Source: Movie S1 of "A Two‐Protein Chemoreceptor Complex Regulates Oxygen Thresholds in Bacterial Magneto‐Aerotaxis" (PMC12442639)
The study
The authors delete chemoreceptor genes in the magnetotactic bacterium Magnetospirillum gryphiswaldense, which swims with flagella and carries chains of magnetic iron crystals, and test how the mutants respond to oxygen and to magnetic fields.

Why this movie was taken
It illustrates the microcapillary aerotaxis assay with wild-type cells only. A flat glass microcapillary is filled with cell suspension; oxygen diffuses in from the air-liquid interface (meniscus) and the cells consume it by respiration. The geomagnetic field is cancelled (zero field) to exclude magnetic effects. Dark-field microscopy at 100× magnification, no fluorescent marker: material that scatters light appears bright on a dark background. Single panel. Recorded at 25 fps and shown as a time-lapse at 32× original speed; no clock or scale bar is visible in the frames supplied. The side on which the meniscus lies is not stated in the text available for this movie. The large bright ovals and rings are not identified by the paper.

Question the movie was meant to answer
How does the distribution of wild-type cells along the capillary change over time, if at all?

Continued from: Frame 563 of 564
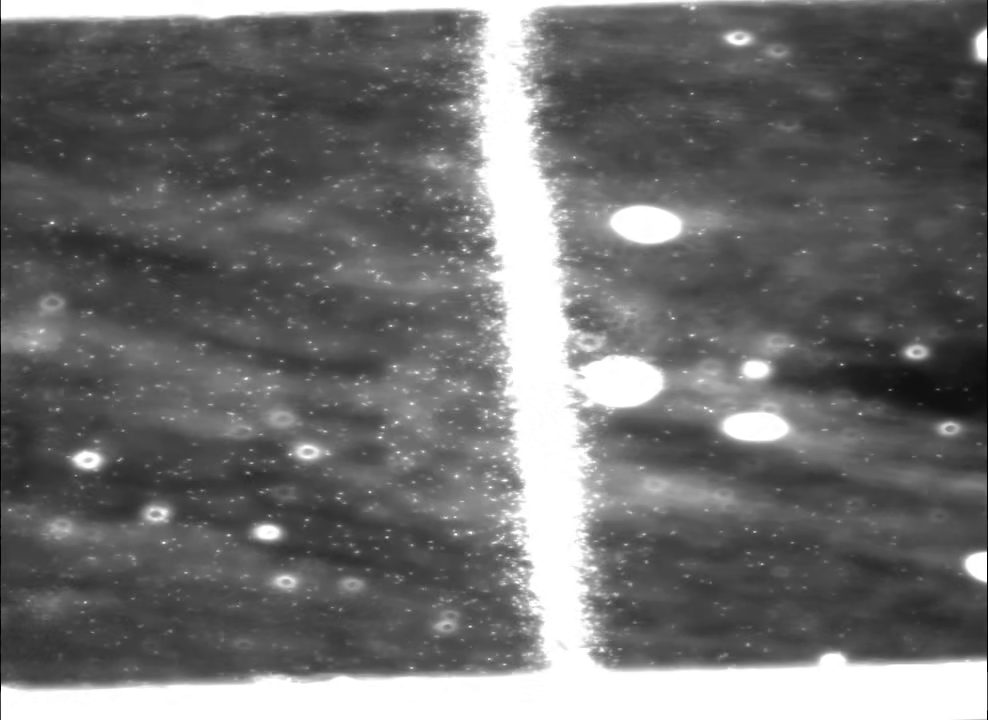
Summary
*M. gryphiswaldense* cells make and read their own oxygen gradient: oxygen enters at the meniscus, respiration consumes it, and chemoreceptor signalling probably adjusts flagellar reversals so that straying cells turn back. At the start, wild-type cells formed only a loose, uneven zone among scattered cells. For about the first 75 s this zone migrated past marks fixed on the glass at a nearly steady pace, a little over one capillary width per minute. It then slowed, to about half that pace by 2 minutes, while tightening. By 3.6 minutes the cells formed a narrow strip from wall to wall. They packed more densely while creeping forward, with a saturated core by 6.5 minutes. After about 9.6 minutes the band barely moved, and no advance was detectable in the last 49 s, up to 12 minutes, though single cells in its fringes kept changing position. This fits respiration nearly matching oxygen supply, perhaps only temporarily: in other zero-field capillaries this species' band had not reached its final position after two hours (PMC4077765). Oxygen was not measured and the meniscus never appeared. Times assume uniform 32× playback.

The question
Wild-type distribution changes strongly: a diffuse, uneven population becomes one dense, narrow band that migrates about two and three-quarter capillary widths and then nearly stops. The movie answers this clearly for the region viewed. Frame 1 shows the loose start, frame 57 the migrating zone, frame 171 the narrow strip, frame 305 the denser core and frame 563 the settled band. Frames 453 to 563 show the near-halt. With the field cancelled, magnetic alignment is not needed for this.

The cause is answered only partly. Tightening favours aerotaxis over flow, but this movie alone shows neither the gradient's direction nor chemoreceptor dependence. In the study's companion movie, wild-type cells outside the band are likewise sparse on one flank, and there that flank faces the meniscus. This makes it likely that the band here advances toward the meniscus. In the same companion movie, cells lacking *cetBA2* still form a band but scatter mostly on the meniscus side.

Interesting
1. The band migrates steadily, then slows over minutes. If the tube is about 1 mm wide, as in other assays of this species (PMC13154873), the early pace is nearly 20 µm/s, about the mean swimming speed reported for its cells (PMC4077765). Either most runs pointed forward, these cells swim faster, or flow helped. The slowing may reflect growing oxygen supply near the source. The kinetics are clear, but the causes are uncertain. Test: image oxygen with a sensor dye, add passive tracer beads, and vary cell density or partly inhibit respiration.

2. The slowing is not smooth. The band speeds up by about one and a half times around 3.7 minutes and again slightly around 6.5 minutes, each time as the field is slid to re-centre it. I am confident of the changes in pace, not of their cause. Illumination is one candidate, since blue light drives this species' band toward the meniscus (PMC13154873); uneven playback is another. Test: repeat with a fixed field, and with red or intermittent light.

3. The band's slant reverses. Its upper part leads by several degrees in the first minute, it is nearly square by about 2 minutes, and its lower part then leads by about 4 degrees. A fixed, skewed meniscus alone would not predict a reversal, so uneven respiration or residual flow may contribute. I am confident of the late lean and fairly confident of the early one. Many cells also stay behind the band, and most appear motile; they may be weak responders, or the fluid there too anoxic to guide them. Test: image the meniscus, add beads, repeat in other capillaries, and track and reoxygenate the stragglers.

